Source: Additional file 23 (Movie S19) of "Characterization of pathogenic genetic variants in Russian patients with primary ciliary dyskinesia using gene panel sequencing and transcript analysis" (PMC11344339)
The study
The authors examine 21 Russian families diagnosed with primary ciliary dyskinesia, a disorder of motile cilia, combining clinical data, gene-panel sequencing, transcript analysis and high-speed video microscopy of brushed airway cells.

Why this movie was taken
It is the recording for family PCD-#19, one movie per proband. The proband is a 12-year-old boy hemizygous for the nonsense variant c.2725C>T (p.Arg909*) in the X-linked gene OFD1. The text says bronchial epithelium was filmed; the caption calls the patient II1, the text IV1. Cells were suspended in saline under a coverslip and filmed by phase contrast (40X objective, 124 frames per second) without any stain or fluorescent marker, so colours are not labels. Cilia were recorded from the side and from the top; which view is shown is not stated. The first and last frames show different fields or orientations. Playback is probably slowed; no clock or scale bar is visible in the supplied frames.

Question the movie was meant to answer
Do the cilia of this patient's airway cells move, and if so, with what pattern, extent and coordination?

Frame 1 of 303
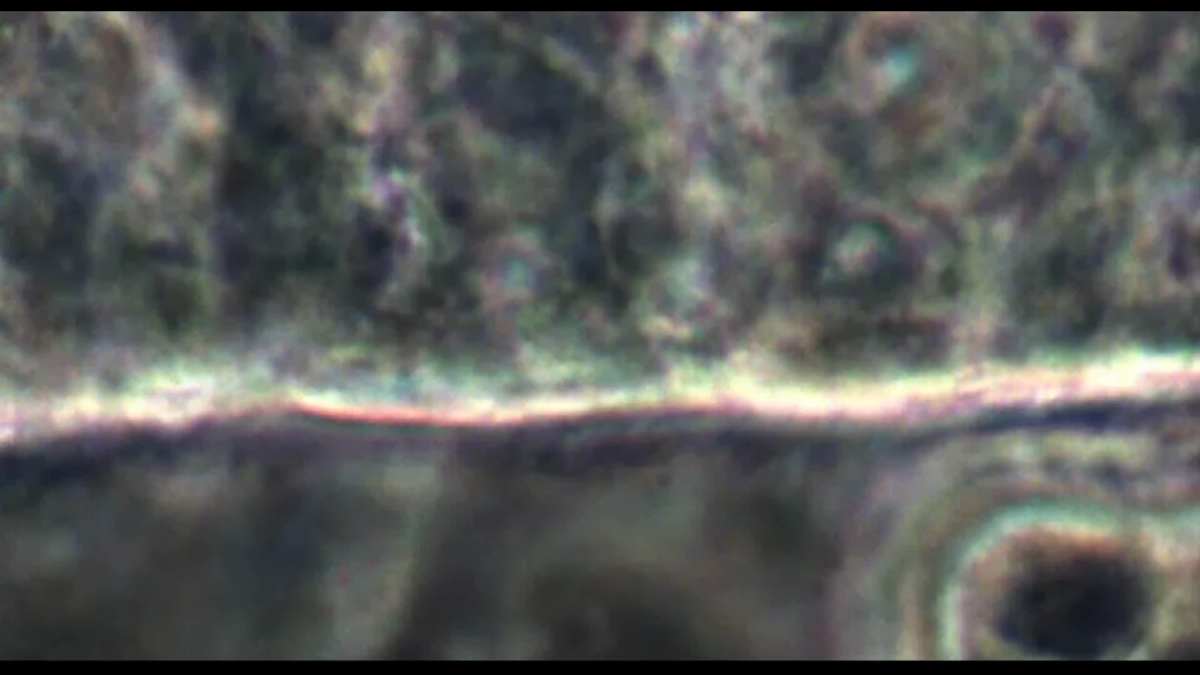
This is a strip of airway epithelium seen edge-on: the cells are packed side by side, and their free, probably apical, surface faces the saline. In healthy airway, each multiciliated cell carries some 200 or more cilia, each grown from a basal body docked under the apical membrane. Dynein arms slide the axonemal doublets to bend each cilium in a fast power stroke and a slower recovery stroke, at roughly 10 Hz, and neighbouring cilia beat in metachronal waves that move mucus.

OFD1 acts at the base of this machine. It sits at distal centrioles and centriolar satellites, where work in other cells shows that it controls centriole length and helps build the appendages needed for docking and ciliogenesis. The boy has a single X, so no normal copy can compensate. p.Arg909* would remove about the last tenth of the protein, if the transcript escapes decay, so cilia could be too few, misplaced or poorly coordinated rather than simply lacking motors.

At this moment the sheet is intact and its border continuous, with a faintly uneven, fuzzy rim in places. I cannot resolve a brush of separate cilia projecting into the fluid; the phase halo brightens this edge and could hide short or sparse ones. Whether anything beats needs later frames.

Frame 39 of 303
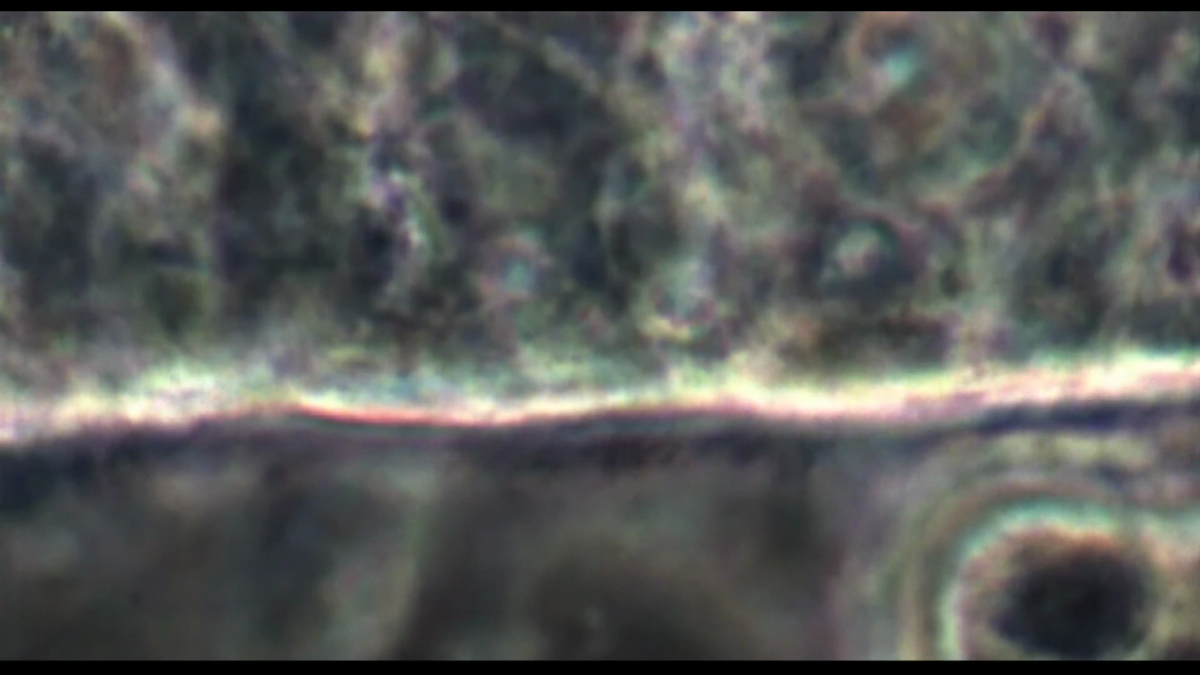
Cilia are beating along much of this border, so their axonemes still have working dynein. Beside the middle cells, fine dark strands stand up from the apical edge, sweep down along it and stand again. In the narrow gap by the round body, the texture rearranges at the same pace. At the end of the sheet farthest from the round body, a dark brush also reaches into the saline, shortens and reaches out again. The cell interiors and border hold still, so drift of the sheet does not explain this, and jostling particles would not recur so regularly.

The patterns return about every 9–10 frames, roughly 12–14 Hz if each movie frame is one camera frame. That is close to healthy nasal cilia (means of about 10 Hz and 12.8 Hz in two series, PMC7545929). Brisk motility would fit a fault at the basal body rather than in the motors. Between the far end and the middle, one stretch is much quieter; its cilia could be few or out of focus. The round body stays put, but it may be stuck, so it says little about fluid transport.

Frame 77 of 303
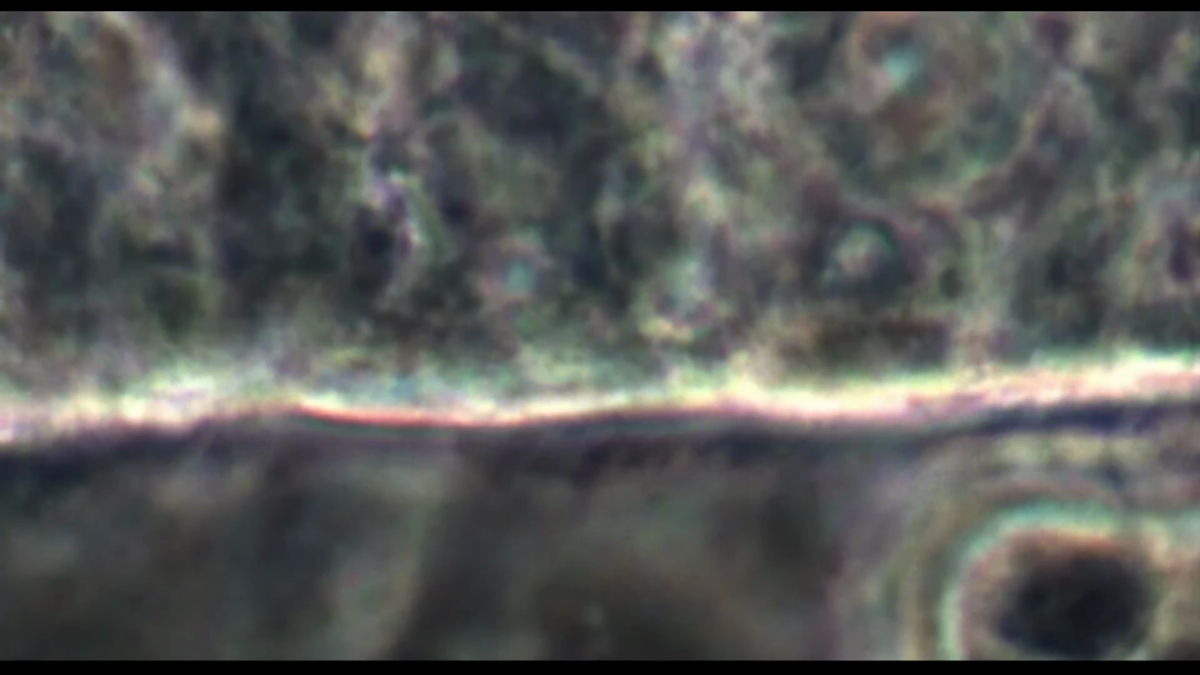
The cilia keep their rhythm, and beside the middle cells the cycle can now be followed. Fine columns stand nearly upright from the apical edge, slant away from the round body, lie along the border as a dark band, blur, and stand up again 8–9 frames later. Axonemes bending from fixed bases would do this; loose particles would wander. Cilia in the gap beside the round body and at the far end of the sheet keep the same pace, about every 9–10 frames, or 12–14 Hz if no camera frames were dropped. The stretch between the far end and the middle still moves little.

This interval therefore covers about four beats. The sweep is wide rather than a stiff flicker, but the blurred phase hides whether the power stroke goes toward or away from the round body. The apical border and cell interiors hold still, and the round body is not carried along. Retained motility would suit an OFD1 defect that leaves dynein working, though this view cannot test basal-body number, docking or orientation.

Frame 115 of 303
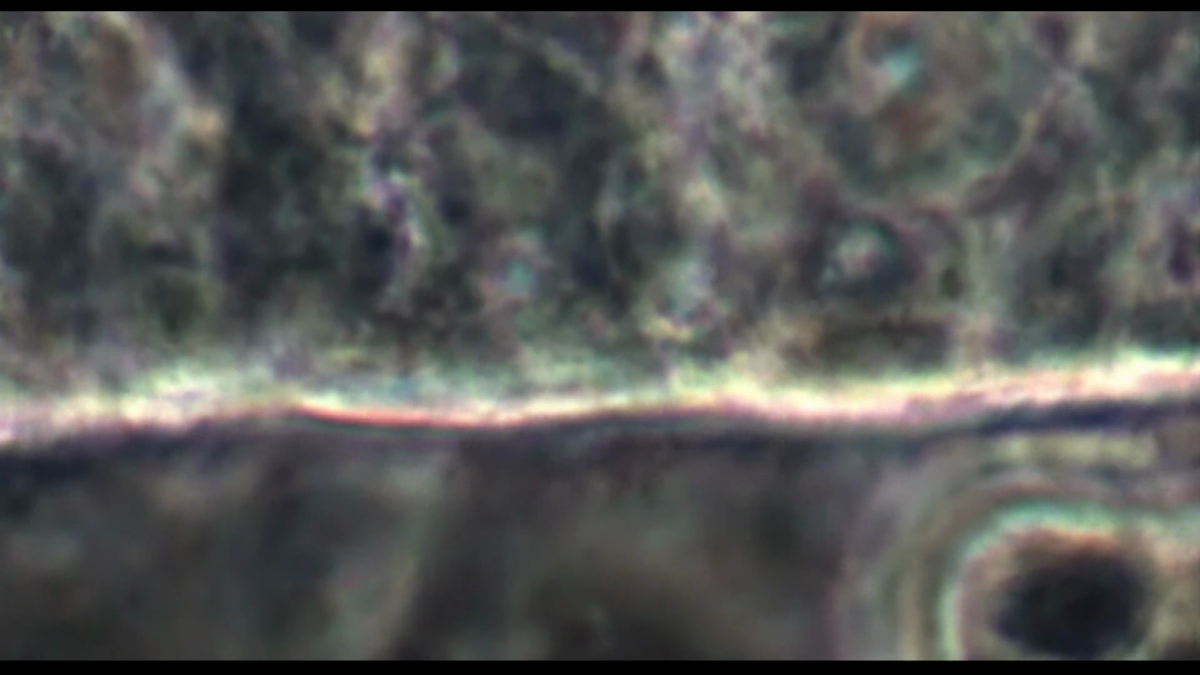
Cilia keep beating on both sides of the middle cells, including the end of the sheet farthest from the round body. There a dark, ragged brush lengthens into the saline, shortens to a thin band and lengthens again about every 10 frames. Beside the middle cells, upright strands appear, flatten along the border and reappear at 9–10 frames. In the gap facing the round body, the pale strip is marked, clears and is marked again at the same pace, so its clear moments belong to the beat cycle and do not show that cilia are sparse.

The sheet therefore carries several active regions at about 12–14 Hz, if each movie frame is one camera frame, separated by a quieter stretch. Cilia within one region rise and flatten nearly together, which suggests local coordination, while separate regions do not all reach the same posture at once. Whether that offset is an orderly wave or loose coordination is unclear here. In other cells, loss of OFD1 impairs the distal appendages that dock basal bodies (PMC9484695), but nothing here counts cilia or basal bodies. The round body has not moved.

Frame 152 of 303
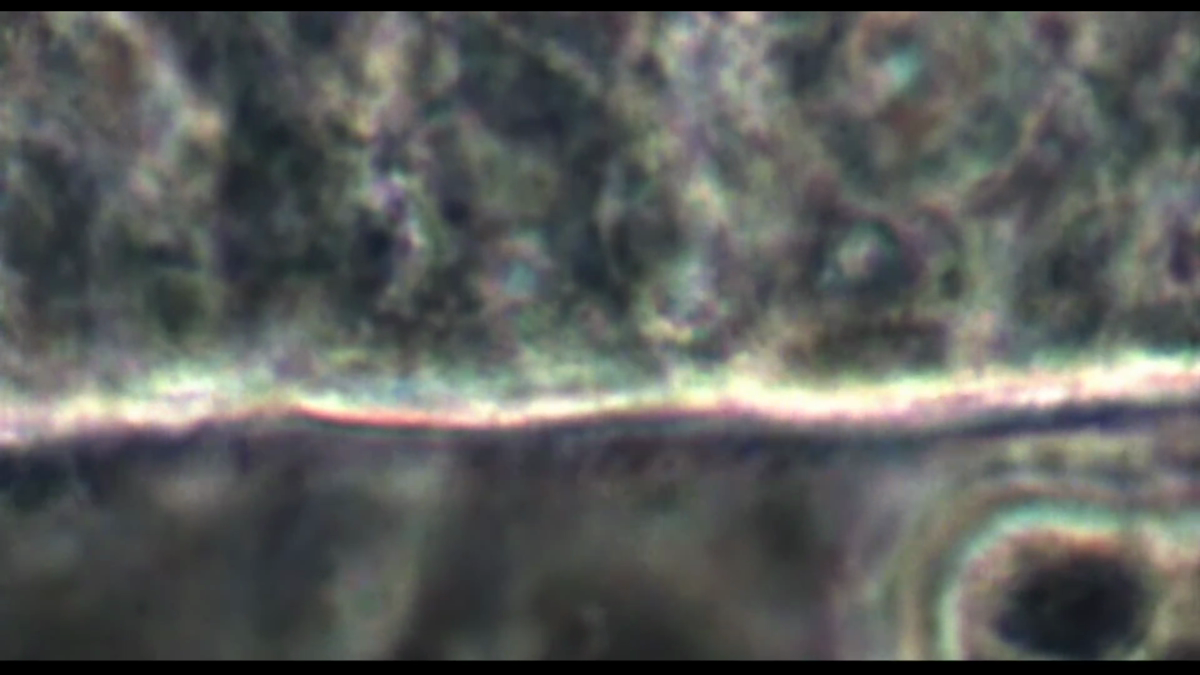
The cilia hold their pace to the end of this field, with no sign of stopping, slowing or speeding up. Beside the middle cells, several separate strands stand upright, merge into a low band along the border and separate again about 9 frames later. In the gap facing the round body, a thin upright strand crosses the pale strip, thickens, disappears and returns, as tethered axonemes would while bending in and out of view. At the far end, the brush lengthens and shortens with a period near 10 frames, so motion is not confined to the cells by the round body.

Dynein-driven bending is retained over much of this border. Coordination is harder to judge. Neighbouring cilia keep nearly constant timing within the middle and gap regions, but timing drifts at the far end, and I see no single wave running along the sheet. In a thick, partly defocused edge, cilia at different depths could overlap and hide a wave. The round body still stays put; it may be stuck, so it cannot show whether this beating produces net flow.

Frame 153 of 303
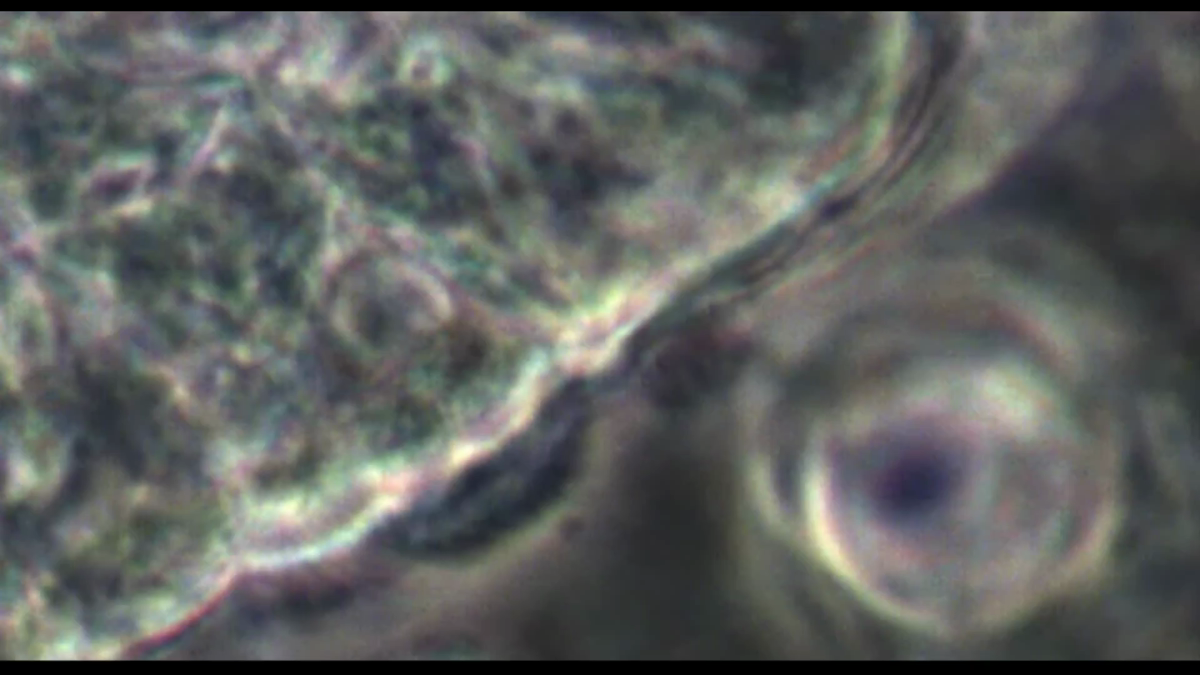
The recording cuts here to a different piece of epithelium, or to the same piece in another orientation, so the difference from the last frame is not something the cells did. One still cannot show beating, and the motion inferred earlier belongs to the first field only.

In this field the free, probably apical, border is scalloped, with individual cells bulging between their junctions. A dark, finely textured, lens-shaped cushion sits on one stretch, a smaller granular patch lies beside it, and thin streaks run along the border farther up. The cushion may be a tuft of cilia leaning together, but trapped mucus or a membrane bleb would look similar, and the parallel streaks could be phase fringes. If it is cilia, they occur in patches with barer border between, which would fit uneven basal-body docking when OFD1 is truncated; brushing damage could also strip cilia. Movement within the cushion, with its base fixed, would be the test.

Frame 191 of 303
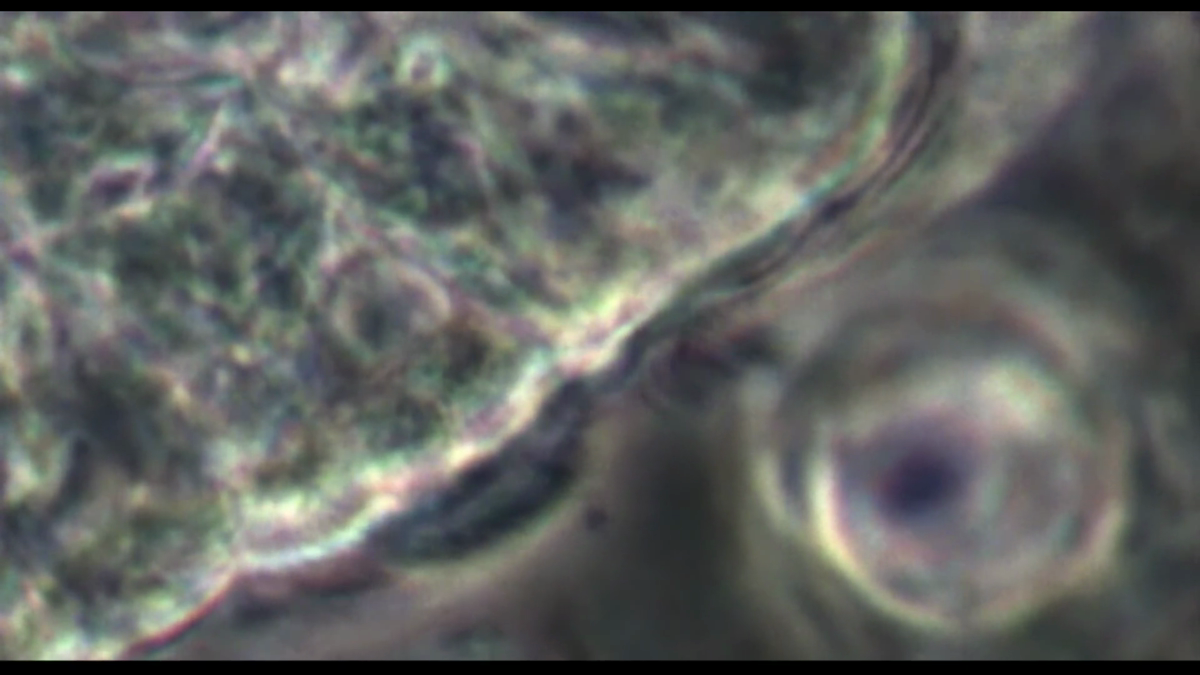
Cilia are beating here in a steady rhythm: the small granular patch is a ciliary tuft. Its strands extend toward the round body, round up into curved, separate strands near the border and extend again about every 10 frames, while their attachment stays put. Axonemes bending from fixed basal bodies would do this. The rate is near 12 Hz if each movie frame is one camera frame, so dynein-driven bending survives, as expected if truncated OFD1 mainly disturbs the ciliary base.

The beat is not confined to the tuft. On the far side of the lens-shaped cushion, a low dark strip rises into a ragged fringe and flattens again at the same pace. The cushion keeps its outline, but its inner streaks shift with the same rhythm, so it may hold leaning cilia or material shaken by them.

A tiny particle beside the cushion swings back and forth parallel to the border once per beat, about four times in this interval, with little net travel. Such regular swings are not Brownian motion; the beating drives them, directly or through a mucus tether. The streaks farther along the border change little.

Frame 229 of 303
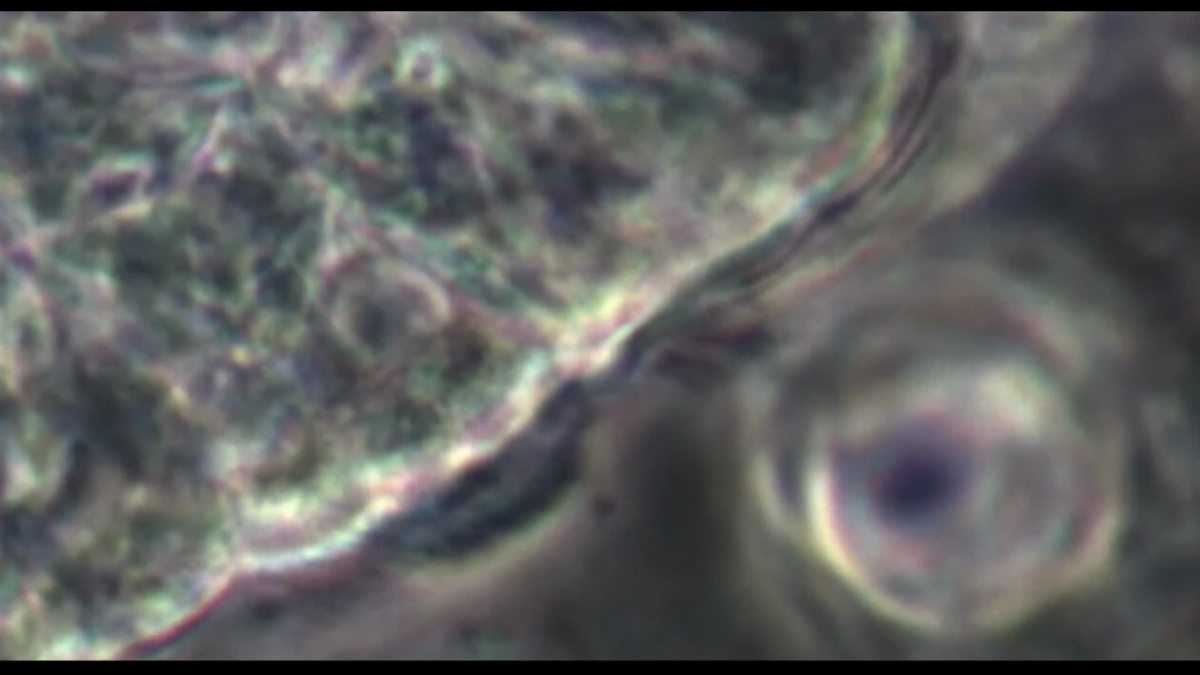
The tuft beats regularly and drives the nearby fluid to and fro without visibly carrying the particle away. Its strands reach out along the border toward the round body, then round up near their attachment, about once every 10 frames. The particle follows, swinging toward the tuft as the strands extend and back beside the cushion as they round up, four times in this interval. Neighbouring axonemes in the tuft share a rhythm, and so does the strip beyond the cushion, which rises into a fringe when the tuft is rounded and lies flat when it is extended. Separate ciliated patches are therefore timed together, with a steady offset between them.

The particle returns to nearly the same places each beat. At this scale viscosity dominates, so a stroke that retraced its path would give no net flow. The tuft's outward and return shapes are not identical, however, so a mucus tether holding the particle is at least as likely. Misoriented or too few basal bodies could weaken transport too, but the frames cannot show that. The cushion keeps its outline while its inner streaks shift in time with the beat.

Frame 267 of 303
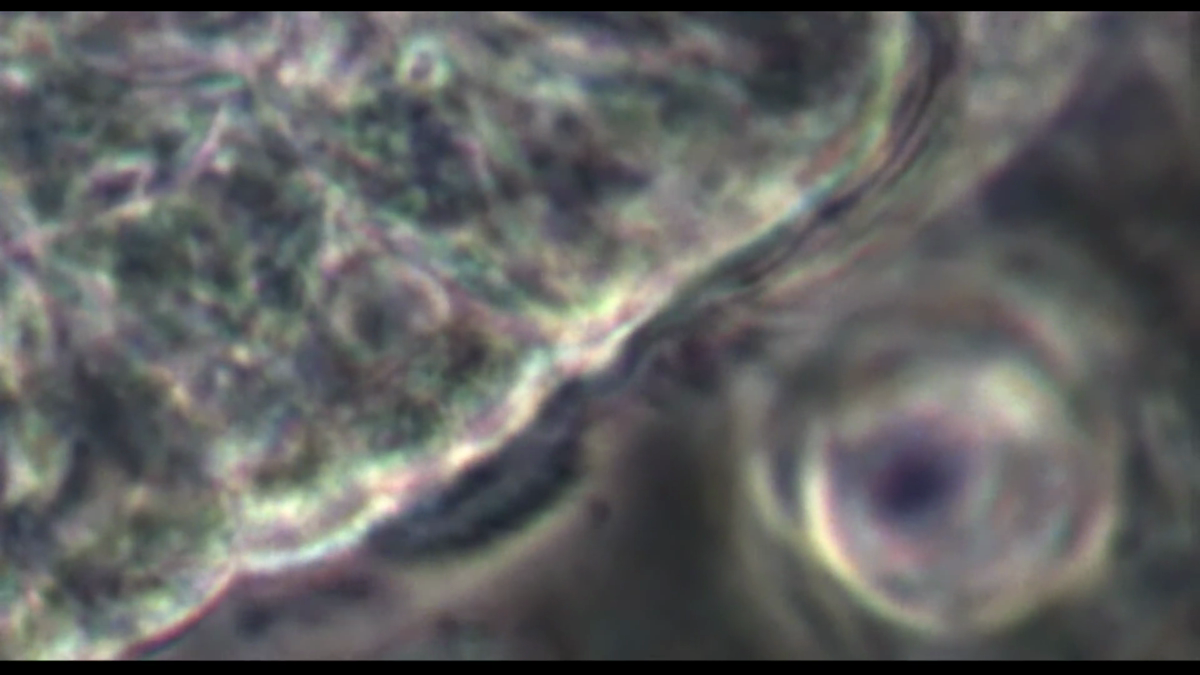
The tuft keeps the same beat, and cilia on the far side of the cushion beat with it. The tuft's strands curl into a rounded bunch with loop-like outlines, extend along the border as finger-like strands, and round up again from the same attachment. As the tuft bunches, the strip beyond the cushion rises into a fringe in which separate upright strands can be made out; as the tuft extends, that fringe flattens. Two patches separated by the cushion thus stay in step, with the same fixed offset as before. Shared flow could couple them, though this movie cannot test how.

The particle swings once per beat, out toward the tuft when the strands extend and back when they bunch, and shows no net drift. Its far points lie 10 frames apart, or about 12 Hz if every camera frame is kept, so the beat is brisk rather than slow. The outgoing and returning tuft shapes differ, as in asymmetric strokes, but I cannot say which is the power stroke. A mucus tether could still hold the particle. The cushion's outline and the streaked border stay nearly still.

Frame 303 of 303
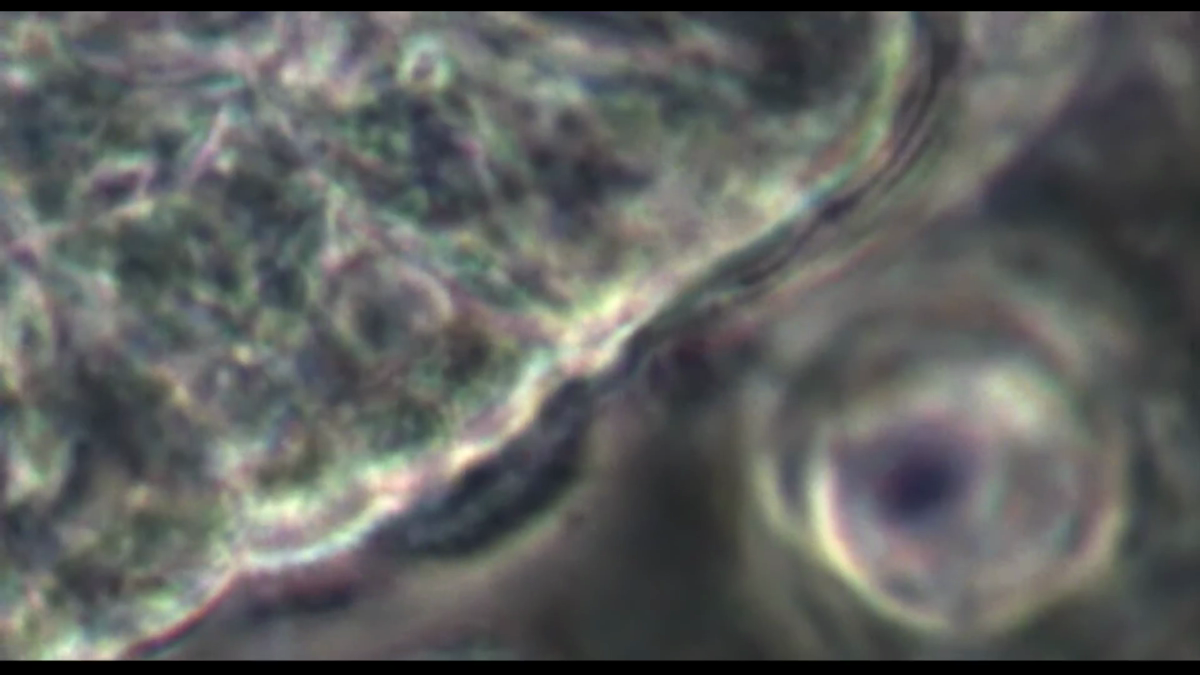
The cilia are still beating when the recording ends, and their tie to the fluid persists. The tuft goes on extending along the border and rounding up about every 10 frames, or about 12 Hz if no camera frames were dropped. The particle still swings out as the strands extend and back as they bunch, lagging the tuft by about a frame. One swing early in this interval is only a little over half the usual size, and later swings recover, so the stroke or its grip on the fluid varies from beat to beat without the rhythm failing.

The strip beyond the cushion also keeps rising and flattening in time with the tuft, so beating spans patches on both sides of the cushion. The cushion's outline holds while its inner streaks shift with the beat. Farther out in the saline, a pale, defocused object bobs slightly more slowly than the tuft, probably driven by cilia elsewhere with their own pace.

Overall, this patient's cilia move at a near-normal rate, with no visible net transport of the one small particle. That is compatible with a basal-body fault that spares dynein, but the movie cannot show one.

